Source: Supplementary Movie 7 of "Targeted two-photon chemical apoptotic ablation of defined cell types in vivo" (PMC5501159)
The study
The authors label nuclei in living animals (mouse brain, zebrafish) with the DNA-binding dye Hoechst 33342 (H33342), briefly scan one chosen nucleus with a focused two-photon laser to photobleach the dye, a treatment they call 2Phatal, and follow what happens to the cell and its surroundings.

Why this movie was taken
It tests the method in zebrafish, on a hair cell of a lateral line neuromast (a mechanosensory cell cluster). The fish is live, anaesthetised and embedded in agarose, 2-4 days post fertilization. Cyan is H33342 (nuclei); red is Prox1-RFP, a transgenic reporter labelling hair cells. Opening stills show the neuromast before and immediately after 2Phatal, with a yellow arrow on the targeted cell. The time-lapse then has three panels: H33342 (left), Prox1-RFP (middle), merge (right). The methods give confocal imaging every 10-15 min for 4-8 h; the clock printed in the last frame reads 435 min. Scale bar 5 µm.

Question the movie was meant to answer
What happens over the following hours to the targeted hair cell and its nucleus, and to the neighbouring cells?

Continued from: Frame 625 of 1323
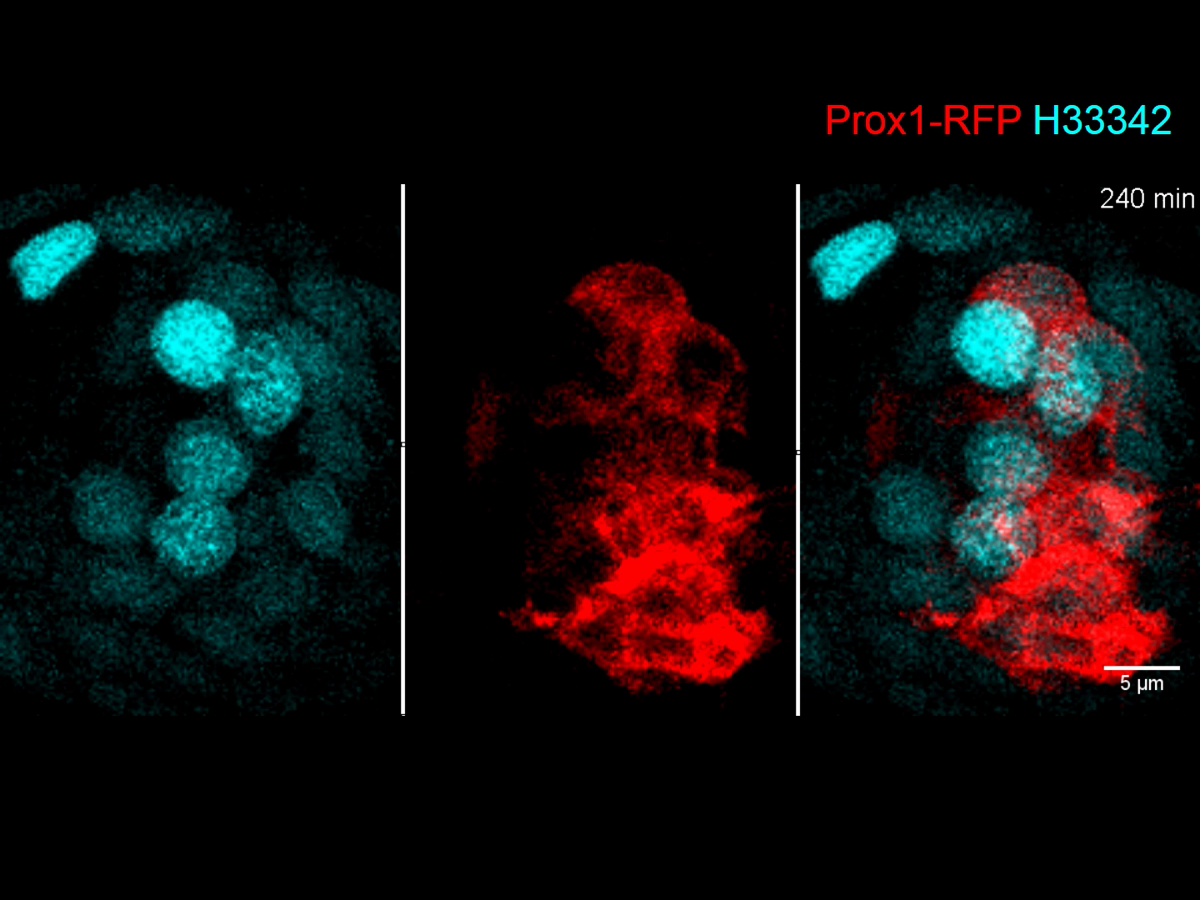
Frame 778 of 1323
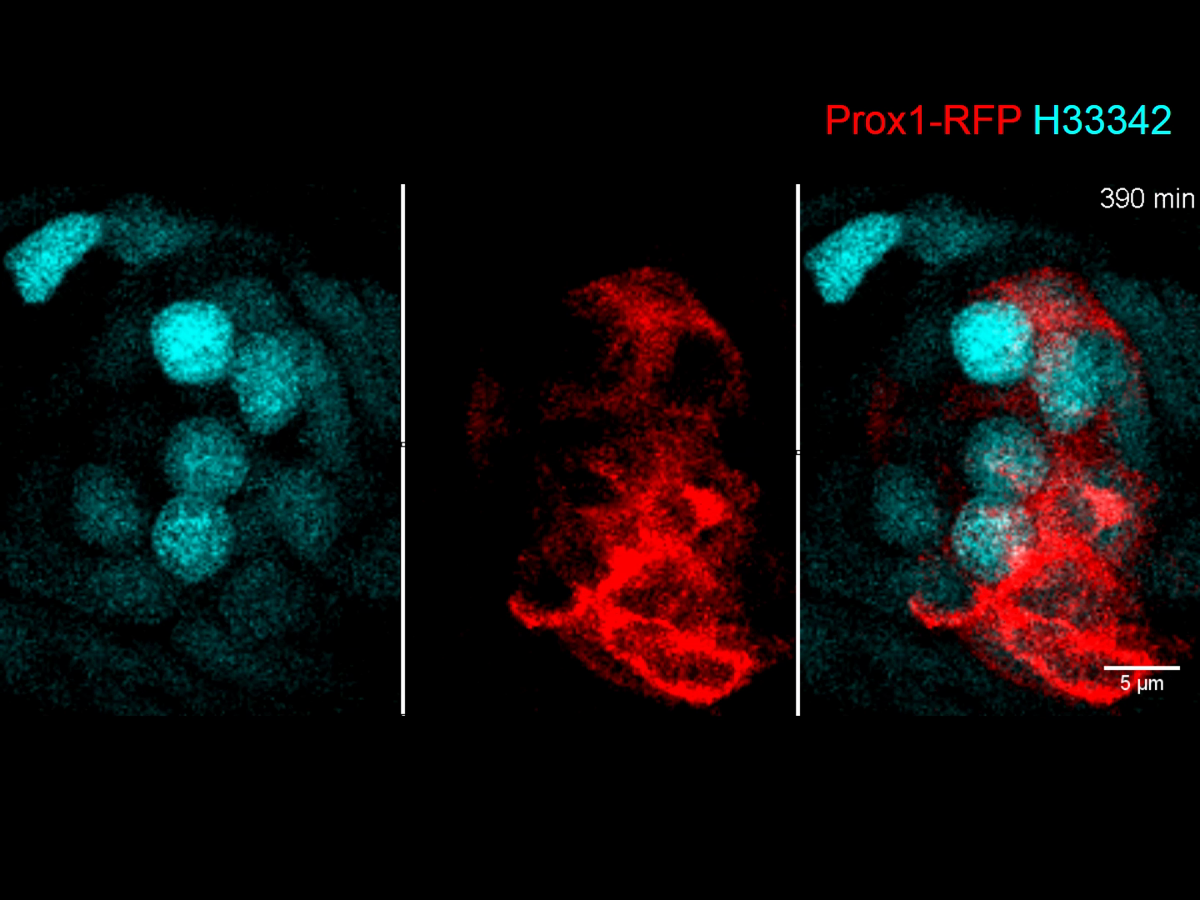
The neuromast has settled into a stable state with one hair cell missing, and nothing new dies between 240 and 390 min. The neighbouring nuclei regain brightness at 255 min and again at 315 min without the pyknotic ball reappearing, so lasting removal or breakdown is now much likelier than a passing focal shift, though these labels still cannot separate digestion inside a neighbour from extrusion.

The nuclei closest to the lesion stay round, whole and stained, with only brief dips in brightness. Survival beside a dead cell for over six hours argues against delayed bystander killing, by the laser or by leaked contents.

The outer edge of the cluster does change. The dim nucleus where the ball had lain looks elongated by 270 min, and from about 345 min a long, crescent-shaped nucleus hugs the upper flank, lying outside the RFP border. This could be a support or mantle cell flattening over the site the corpse left, or a different edge cell entering the plane.

Weak Prox1-RFP still bridges the gap, and the thin strand along its outer edge is no longer distinct, perhaps as survivors settle against one another. The bright RFP patch below stays beside its dim nucleus but drops out at 375 min and is back at 390 min, so it passes in and out of the plane. That suits a living hair cell, but RFPs can keep fluorescing in lysosomes [PMC3931630], so engulfed debris remains possible.

No nucleus visibly divides. In other work, restoring a neuromast's full set of hair cells takes 2-3 days [PMC7612129], so its absence here is unsurprising.

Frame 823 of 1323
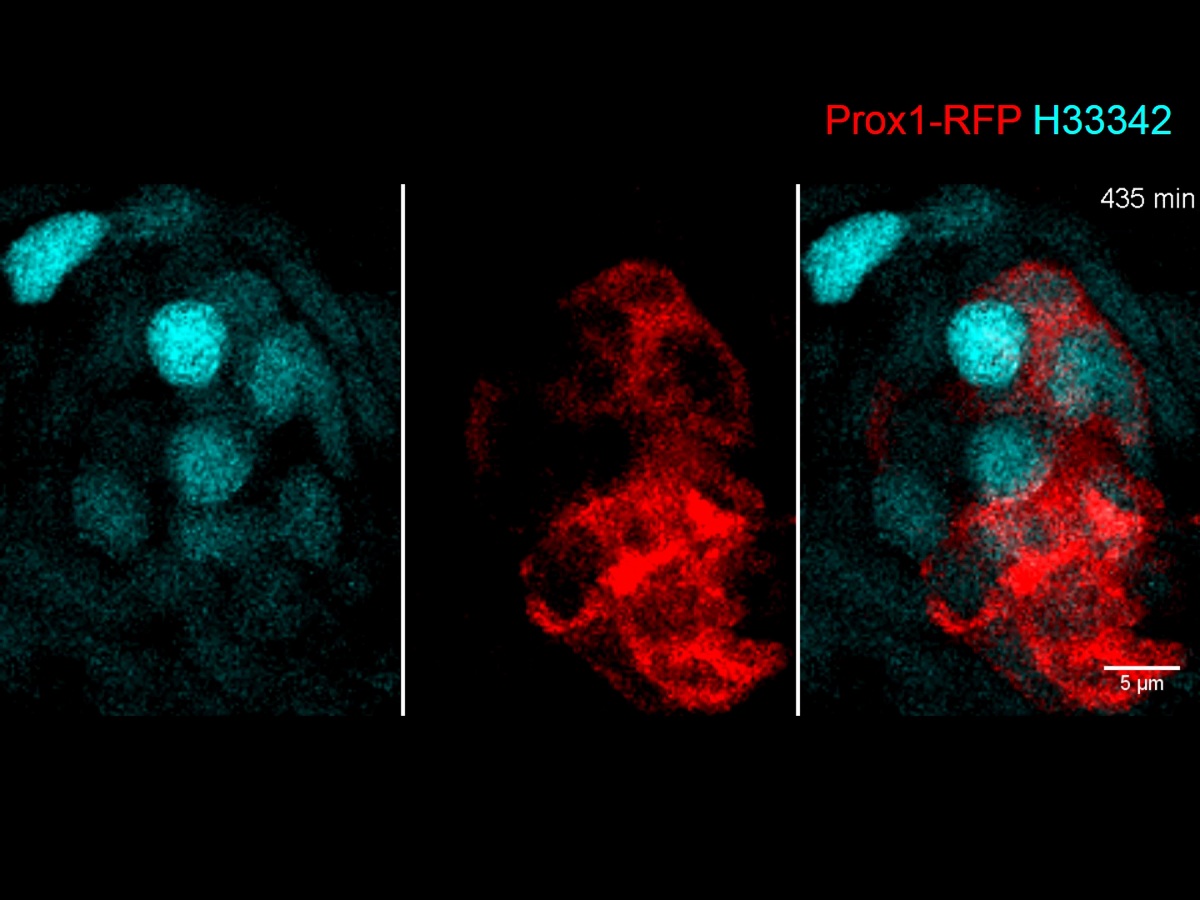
The neuromast reaches 435 min, the last time point, with the targeted hair cell gone and no second death evident. The one notable change is in the lower of the two stacked inner nuclei: its H33342 fades stepwise from 405 min and is only a diffuse patch by 435 min. The targeted cell's nucleus swelled, thinned and then balled up, but this one never shrinks, brightens or fragments. Prox1-RFP spreads over its position while an RFP outline closes around a neighbouring nucleus-shaped gap, so the lower cells have probably slid or tilted through the optical plane. A slow, non-condensing death cannot be fully excluded without later images.

The nucleus just above it and the strongly stained upper one stay round and whole. Only weak RFP bridges the lesion site, and no mitotic figure or new hair-cell nucleus appears there. The bright RFP patch persists beside its dim nucleus, leaving its identity unresolved. The lesion thus appears to have removed one cell within hours, without visible replacement.

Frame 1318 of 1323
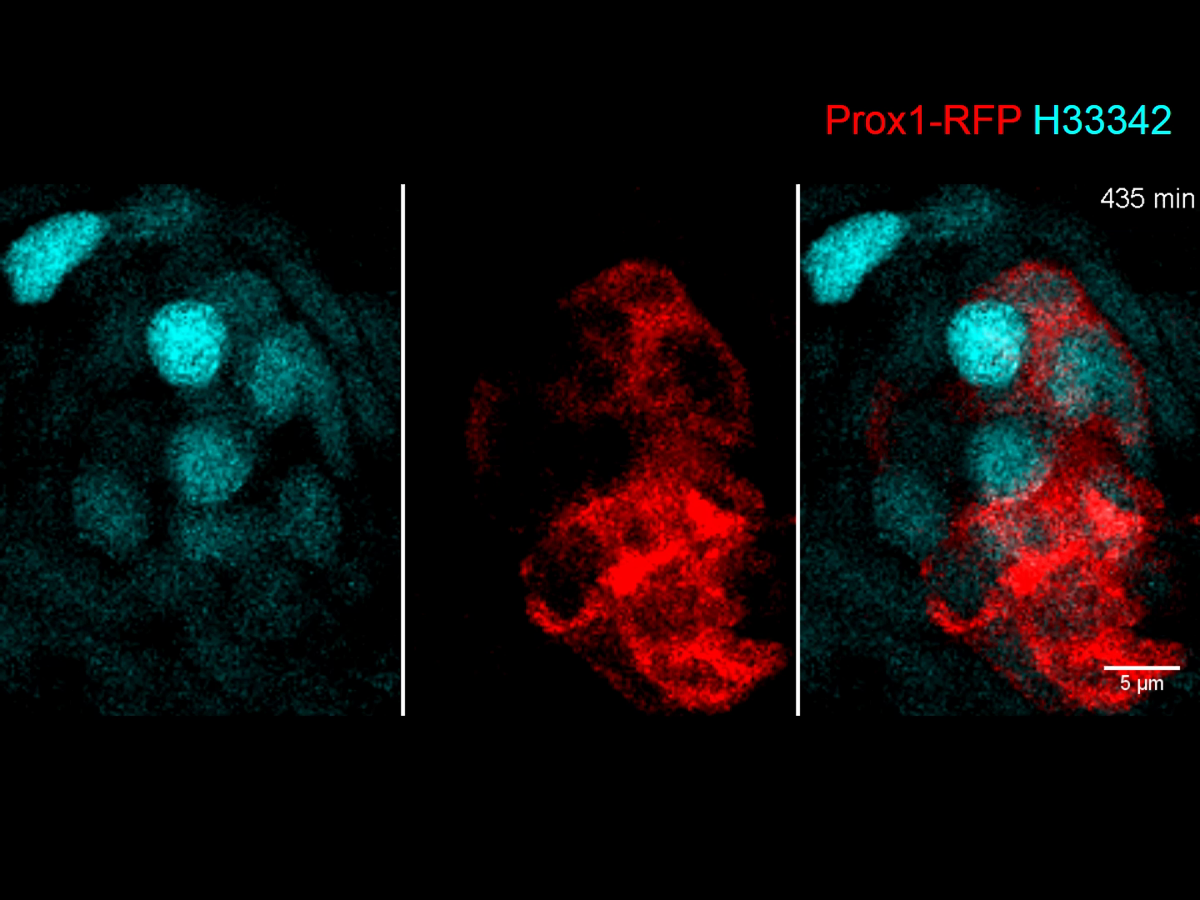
The neuromast has not advanced beyond 435 min, because after first reaching that time the movie replays the same series from the "before" image, and this is the last image of the second showing. The apparent return of the intact target and its second collapse are the same death seen again. The faded lower inner nucleus therefore cannot be followed any further, and whether it moved out of the plane or is slowly dying stays open.

Taken together, the movie shows one hair cell lost after a lesion confined to its nucleus. The nucleus swelled modestly, collapsed, condensed into a single ball by about 75 min and was gone from view by 210 min, while the nearest neighbours, apart from that faded one, still have round, whole nuclei. The delay and the condensation suggest that DNA damage triggered a regulated, probably apoptotic death rather than immediate rupture, but without a caspase or membrane marker this remains an inference. How the remains were cleared is also unresolved. Only weak Prox1-RFP spans the lesion site, so replacement by support cells, if it occurs, lies beyond this recording.

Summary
Lateral line hair cells turn water motion into signals to afferent nerves, and support cells surround them. Here, intense excitation of H33342 in one hair cell's nucleus probably damaged its DNA. The nucleus dimmed at once but kept its outline and changed little by 15 min. By 30 min it had swollen modestly, to about 5.6 by 6.0 µm, with dye mostly at its rim, and by 45 min only a crooked sliver remained. The chromatin rounded into a small pyknotic ball by 75 min, moved by 90 min to the outer flank of the Prox1-RFP cluster, where it lay against a dim nucleus, and stayed there, about 2.5 µm across and unfragmented, to 180 min. It dimmed by 195 min and was gone from view by 210 min, not returning by 435 min. Weak Prox1-RFP filled the vacated space, mostly by 75 min, as surviving cells probably closed in. No neighbour condensed or divided, though one lower inner nucleus faded after 405 min, probably by leaving the optical plane. The delay and condensation suggest regulated, probably apoptotic death.

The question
The targeted hair cell died: its nucleus swelled, collapsed, condensed and disappeared within hours, while nearby nuclei stayed whole. The movie answers this clearly for the target's nucleus and for the lack of evident bystander death, but only partly overall. Frames 154 and 382 show the local lesion, 430 the collapse, 490 the displaced pyknotic ball, 610 its loss, and 778 the intact neighbours at 390 min. Apoptosis is not proved without a caspase or membrane marker, clearance could be engulfment or extrusion, and the neighbour that fades by 435 min (frame 823) cannot be followed: the rest of the file replays the same series. This is one cell, without a dye-free laser control, and replacement is not seen.

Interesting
1. The nucleus swelled before condensing. This could mean early chromatin loosening or loss of volume control, perhaps a mixed death mode. Confidence is moderate at best, because it only slightly exceeded its pre-lesion size and focus could alter apparent size. Test with z-stacks, a caspase-3 reporter, a membrane-integrity dye and caspase inhibition.

2. The pyknotic nucleus stayed single and parked at the flank for about 90 min before fading, and a crescent-shaped nucleus later lay along that flank. That could be slow digestion inside a support cell or macrophage, or extrusion with edge cells flattening over the site. The persistence is clear, the route uncertain. Test with membrane-labelled support cells, a macrophage reporter, and a phagosome or acidity sensor in z-stacks.

3. A bright Prox1-RFP wedge stood beside a dim flank nucleus from 45 to 90 min, vanished, returned within about 0.5 µm of the same place by 150 min, and was seen to 435 min with another brief gap at 375 min. It is probably one structure crossing the plane, either a living hair cell's cytoplasm or RFP retained from the dead cell. Confidence in either identity is low. Test by photoconverting the target's cytoplasm before the lesion and tracking it alongside a hair-bundle or lysosome marker.

